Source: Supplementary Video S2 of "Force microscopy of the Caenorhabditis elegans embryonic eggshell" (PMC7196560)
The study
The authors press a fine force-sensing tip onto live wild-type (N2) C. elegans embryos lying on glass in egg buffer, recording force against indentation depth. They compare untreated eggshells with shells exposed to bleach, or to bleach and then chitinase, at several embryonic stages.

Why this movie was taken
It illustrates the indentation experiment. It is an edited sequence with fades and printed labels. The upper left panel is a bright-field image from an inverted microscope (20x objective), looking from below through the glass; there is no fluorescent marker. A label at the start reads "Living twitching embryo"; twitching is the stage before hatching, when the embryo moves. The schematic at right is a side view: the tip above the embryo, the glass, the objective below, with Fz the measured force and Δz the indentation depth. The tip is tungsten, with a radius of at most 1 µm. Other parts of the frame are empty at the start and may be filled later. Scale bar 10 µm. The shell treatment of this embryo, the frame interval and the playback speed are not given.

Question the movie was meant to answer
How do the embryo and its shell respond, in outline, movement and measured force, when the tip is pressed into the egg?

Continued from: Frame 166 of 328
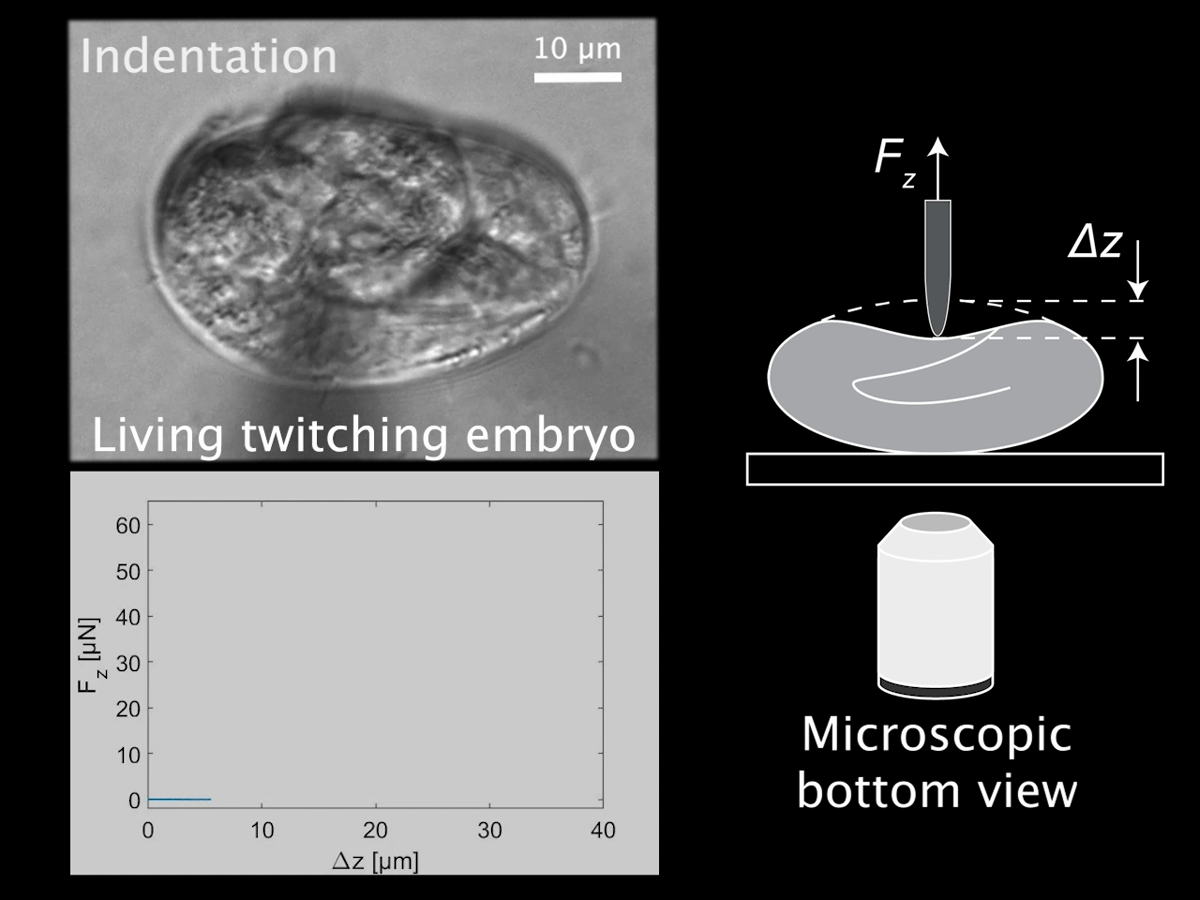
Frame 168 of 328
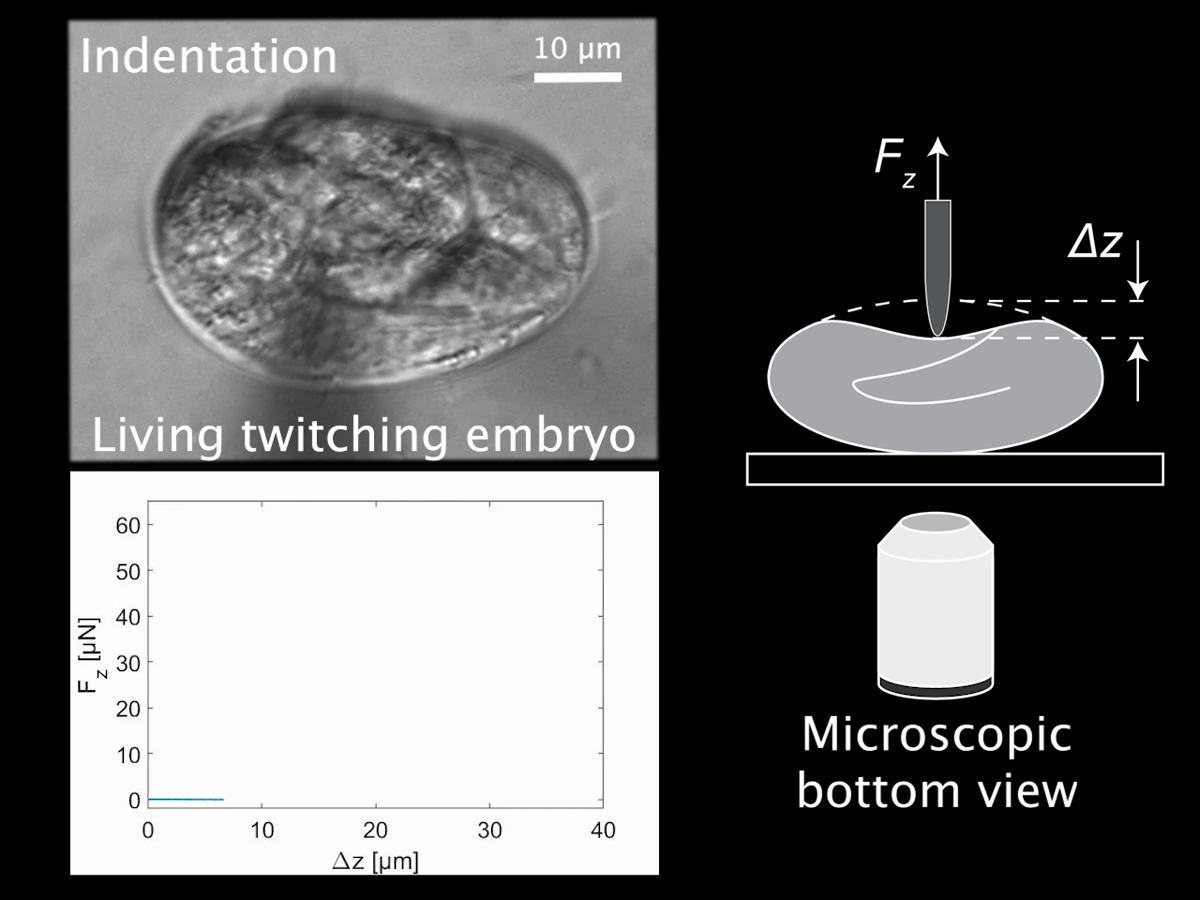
The embryo keeps twitching inside a shell that still carries no measurable load. Granular tissue rearranges at the pole beside the central fold. Within that fold, the coarse creases and what remained of the oval margin give way to a finer, more granular texture. The fold's far edge and the creased segment beyond it barely move, so the motion again looks like a small, muscle-driven roll or bend of tightly packed body parts rather than a shift of the whole embryo.

The tissue image holds for one frame and then changes while Δz advances steadily, because the video repeats images at regular intervals; the step is therefore not evidence for an abrupt twitch.

Force stays flat near zero as Δz passes from about 5.5 to 6.6 µm, with the outline unchanged and the probe still blurred. The tip is probably still approaching through buffer, so the shell's stiffness is not yet being tested.

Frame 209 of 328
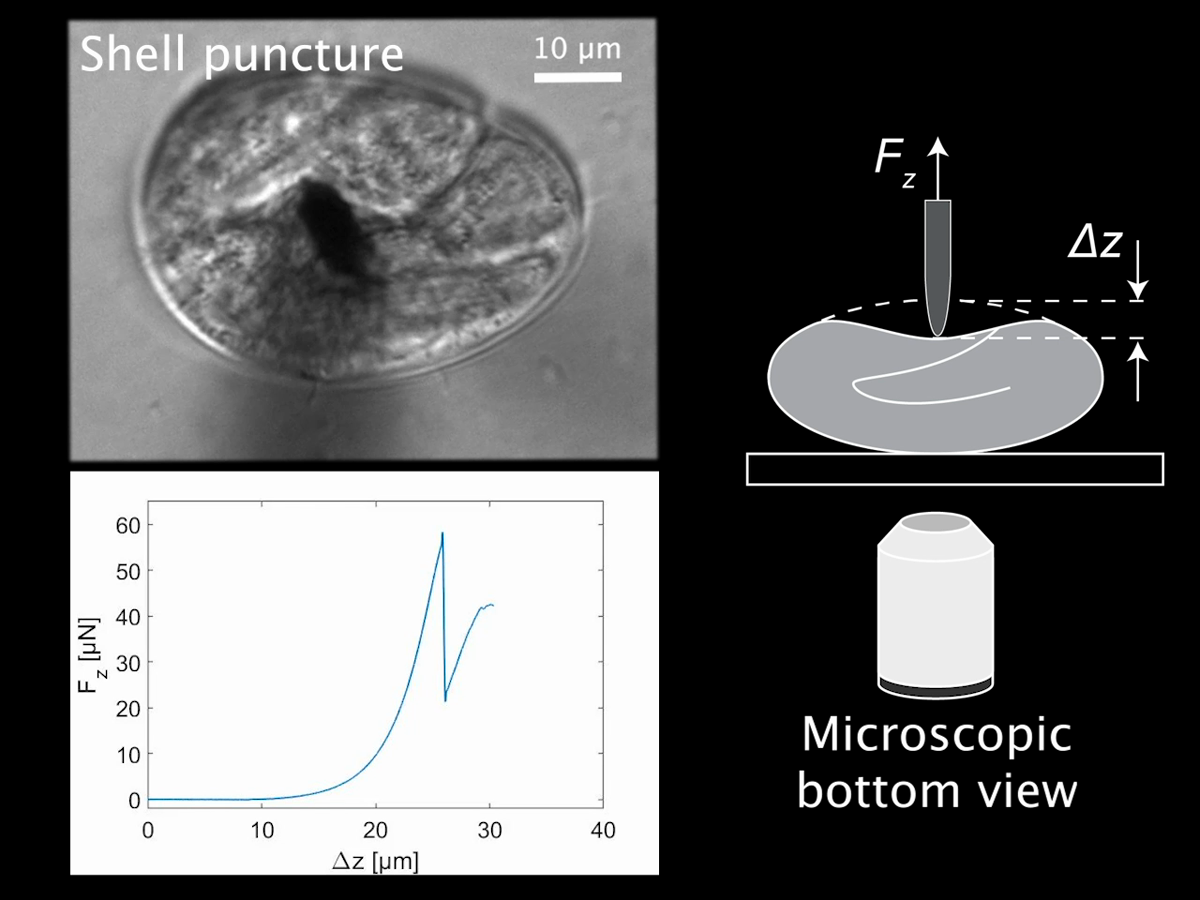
The eggshell has failed under the tip after stiffening strongly. Force lifts off zero near Δz 10 µm, confirming the earlier travel through buffer, then climbs ever more steeply to about 58 µN near 26 µm, roughly 16 µm past contact. Stretching of the shell and pressurised contents probably add to bending resistance as the egg again broadens by a few micrometres and its edge notches at the end of the rounded fold.

Force then plunges to about 21 µN over a fraction of a micrometre, as expected of an abrupt tear, and the authors label the moment "Shell puncture". Within a frame of the drop the egg jumps: its bulged flank springs in by about 1 µm, mostly as a sideways shift of the whole egg with a slight narrowing, as if sudden release let it slip back under the tip. Force stays above zero and climbs back to about 42 µN while that flank creeps out again, probably because the remaining shell, inner barrier and body resist the advancing tip. The late levelling may mark tissue yielding or slipping. The egg neither collapses nor visibly leaks, so the hole is probably small or plugged by the tip.

The embryo rearranges markedly near first contact, restoring the long cleft. Its folds then mostly stay put, although the fold margin finally bends around the tip. The smooth rise shows no obvious twitch signal.

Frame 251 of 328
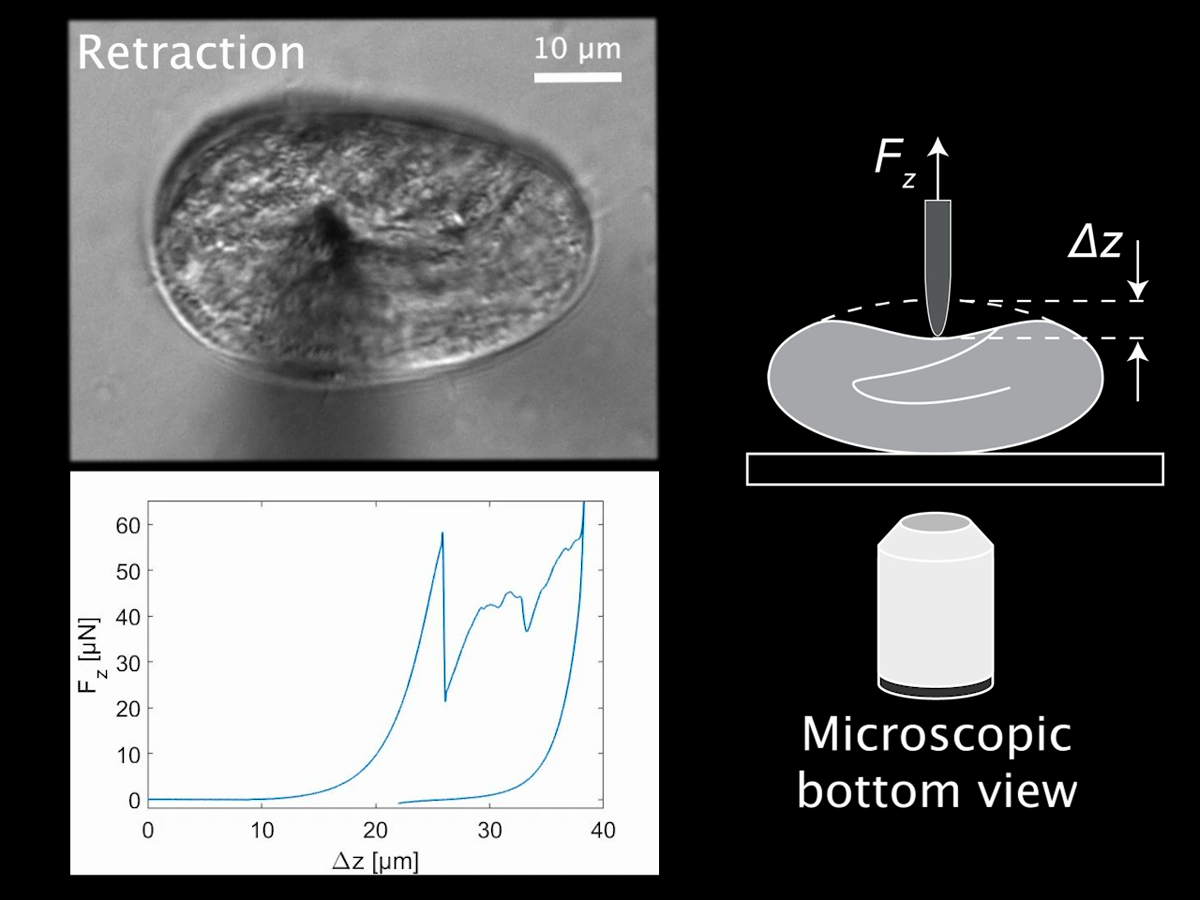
The punctured egg first resists further penetration, then recoils while giving back little of the work put in. Past 30 µm, force wavers near 42–45 µN, slips to about 37 µN near 33 µm and recovers, as if tissue or torn shell were yielding in small steps. The near-vertical rise beyond 60 µN at 38 µm, some 28 µm past contact, probably means tissue is being squeezed against the glass.

On withdrawal, force is nearly zero by 30 µm, whereas loading still carried tens of micronewtons there. Tearing, tissue damage and viscous flow probably consumed the difference. The outline narrows by about 3–5 µm. The notch opens and about half of this narrowing occurs while force falls from its peak to about 3 µN; the rest follows with almost no load, so the remaining shell is still elastic but lags the tip and hardly pushes on it. The slightly negative force at the end could be drag, drift or material clinging to the tip.

The clefts survive the breakthrough and the deepest compression, then dissolve into uniform granular texture during withdrawal. That could be tissue disrupted by the squeeze losing its form as support is removed, although the shell's rise may also shift focus. No clear twitch or outflow is visible; survival remains unproven.

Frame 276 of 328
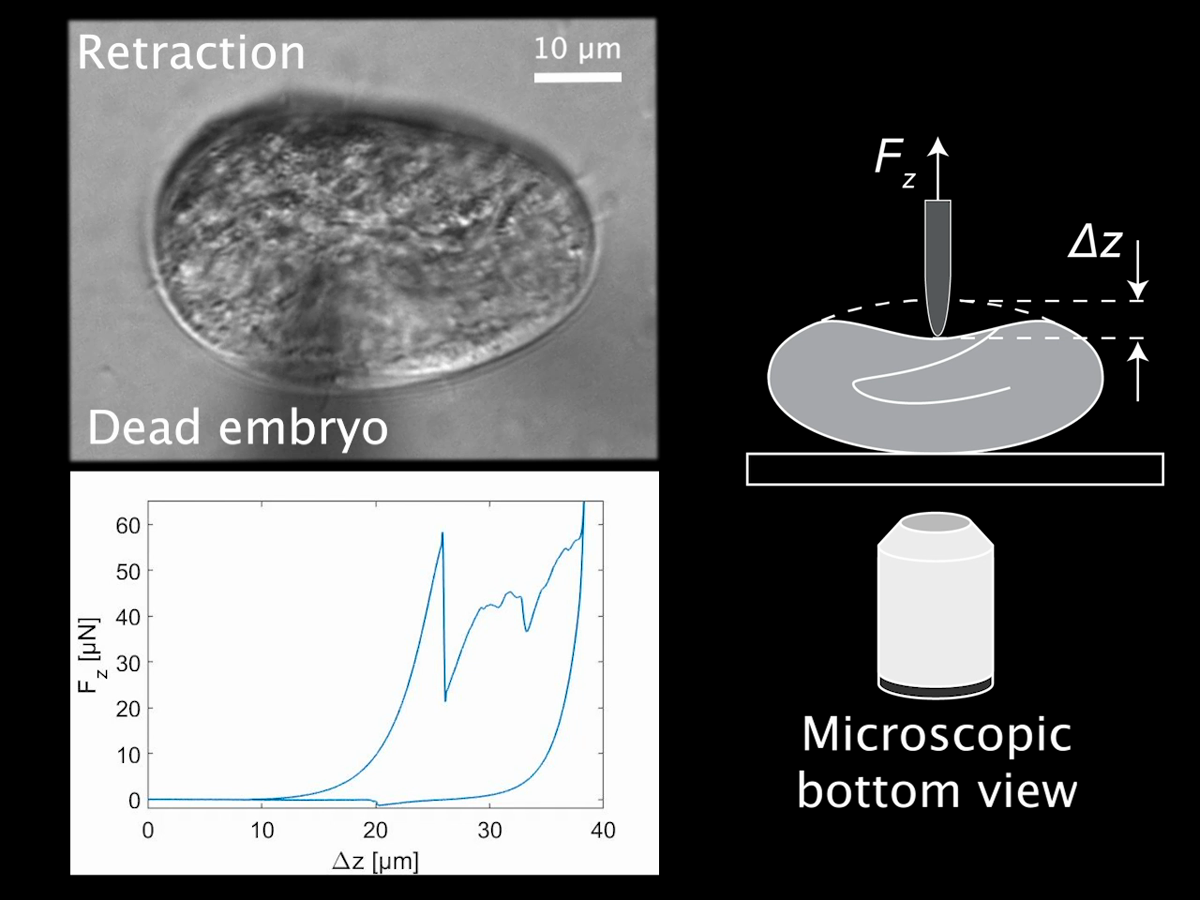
The punctured embryo lets go of the withdrawing tip and does not resume twitching. The tip is pulled with slightly more than 1 µN until Δz is near 20 µm, then force snaps back to zero and stays flat. The egg answers in the same frame: its outline, which had been drawing in, steps outward by about 0.3 µm across the short axis. The pull was therefore reaching the shell, lifting and narrowing the egg, which supports sticky tissue, torn shell or membrane clinging to the tip over drag or drift. Release comes about 10 µm deeper than first contact, so the tip probably detached from inside the wound or from a surface that had not sprung fully back.

As the tip blurs away, the dark crease running from it relaxes to fine lines, while granules elsewhere largely keep their places. After the first indentation, folds rolled again once recoil ended; here they do not, and no long cleft returns. This supports disrupted tissue and the authors' "Dead embryo" label, although stillness alone could be paralysis.

The shell keeps its oval form without visible outflow, while the flank opposite the dark edge creeps outward by about half a micrometre, probably slow recovery. The lobed bulge and its notches are now a smooth dark rim, as expected if a living, folded body had been shaping them. The shell can still hold its shape after its barrier has probably been breached.

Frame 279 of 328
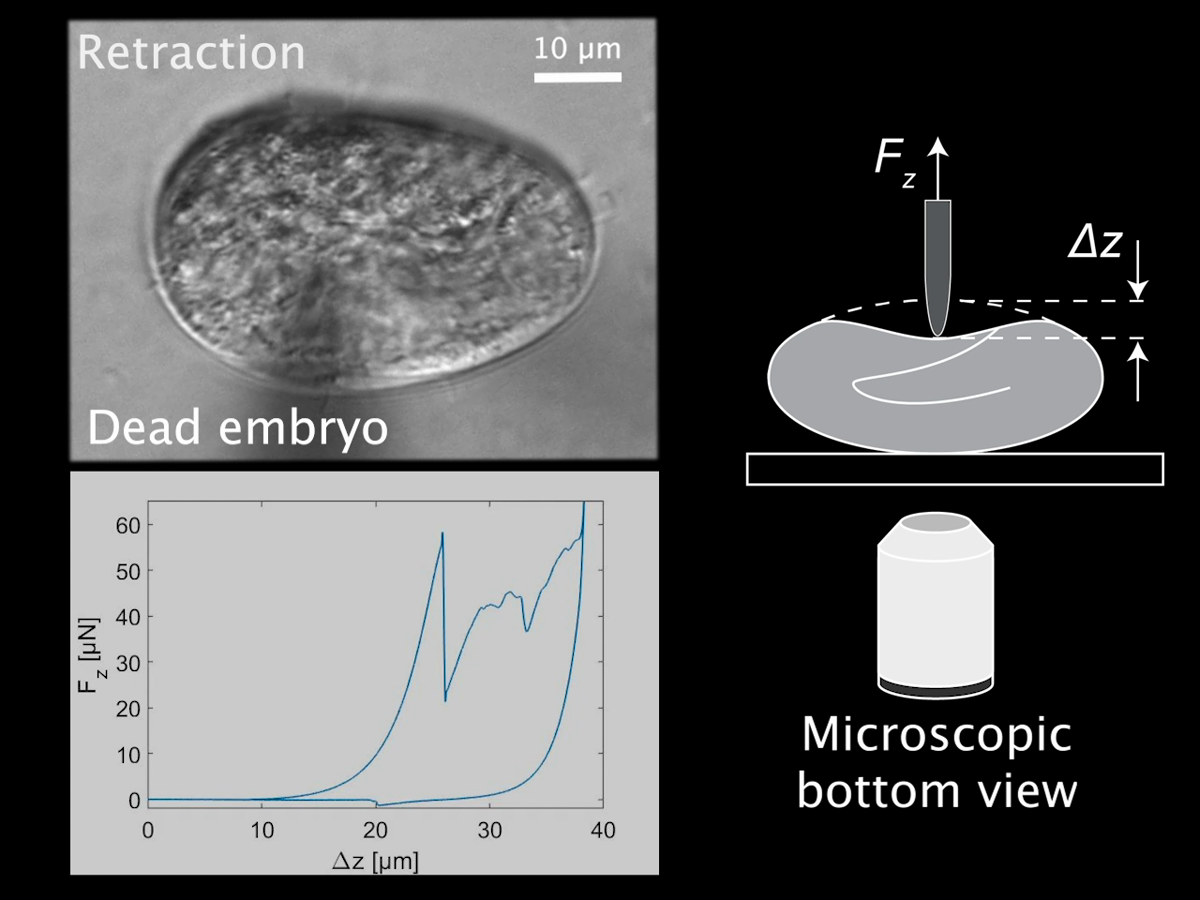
The punctured embryo and its shell do not visibly change: the granular tissue, the fine lines near the former tip site, the oval outline and the smooth dark rim all keep their places. The force record is already complete, with its return branch resting at zero, and the dimming of the plot and label is an editing fade, not a response of the egg.

The video is still running through this fade, since its fine grain keeps changing, so the lack of twitching is real and agrees with the "Dead embryo" label. It adds little, because the interval is only a few frames and a living embryo also pauses between contractions. The shell does not sag, and no material visibly escapes. Its fast elastic recoil therefore seems to be over, although slow creep, leakage or swelling through the wound could not be detected in so short a time.

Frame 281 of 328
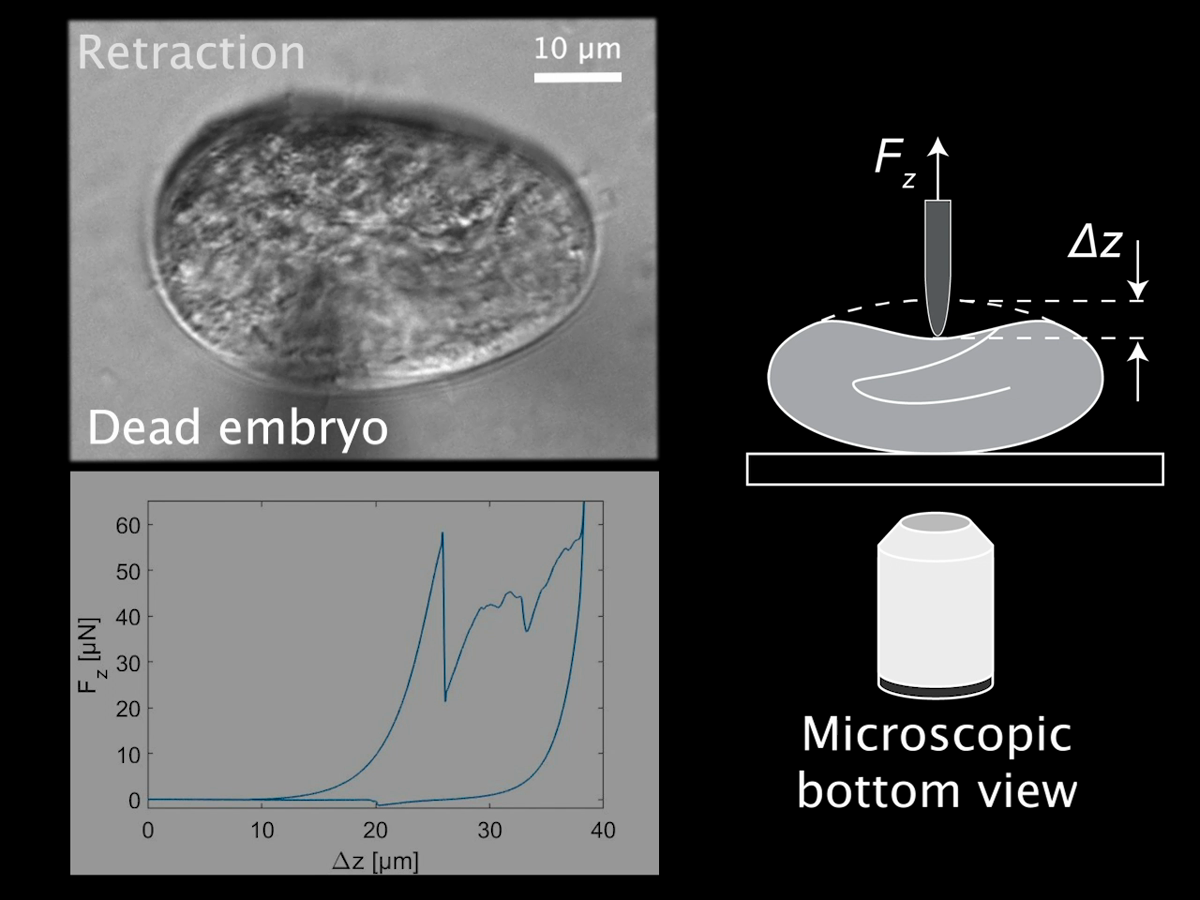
The punctured embryo shows no visible movement, and its shell holds the same oval form. The granular tissue, the fine lines near the former tip site and the smooth dark rim all stay in place, with no visible outflow or sagging. Only the finished force plot dims as the edit fades it out, so this says nothing about the egg's mechanics.

This is consistent with the "Dead embryo" label but adds almost no independent support. The video is running, but the interval is only two frames, so a pause between contractions, paralysis and death would all look alike here. The stable outline suggests that the torn shell can keep its shape without the tip, but slow leakage or swelling through the wound would need longer observation.

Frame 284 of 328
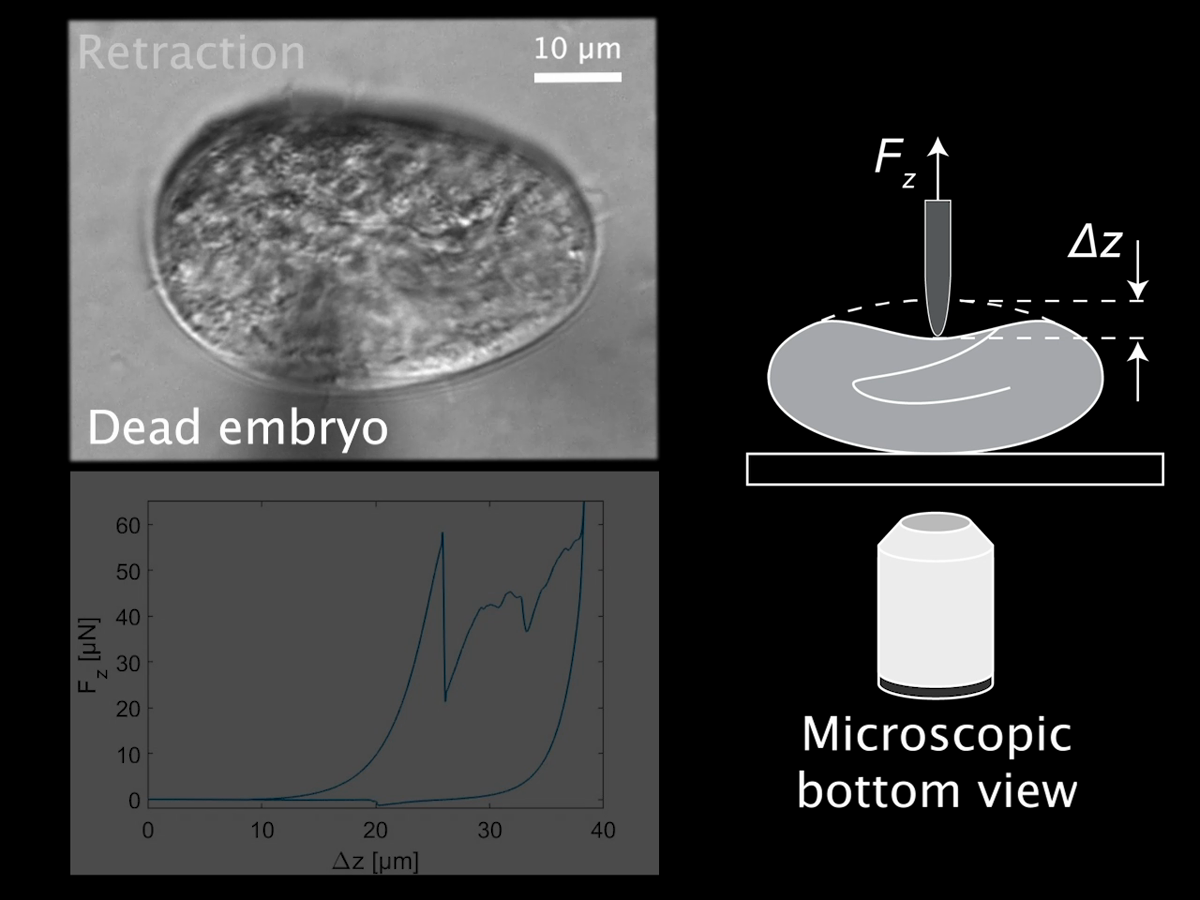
The punctured embryo and its shell again show no resolvable change. The granular tissue and the fine lines near the former tip site keep their places, any difference in fine texture is no greater than image flicker, and the oval outline and smooth dark rim persist without visible outflow. The force record was already complete, so the fading plot carries no new mechanical information.

No body fold rolls and no cleft reopens, which remains compatible with the "Dead embryo" label. Over three frames, though, this cannot separate death from paralysis or a pause between contractions. The steady outline argues only against rapid collapse after the tip came out; the remaining shell, probably with tissue plugging the wound, may be holding the contents in.

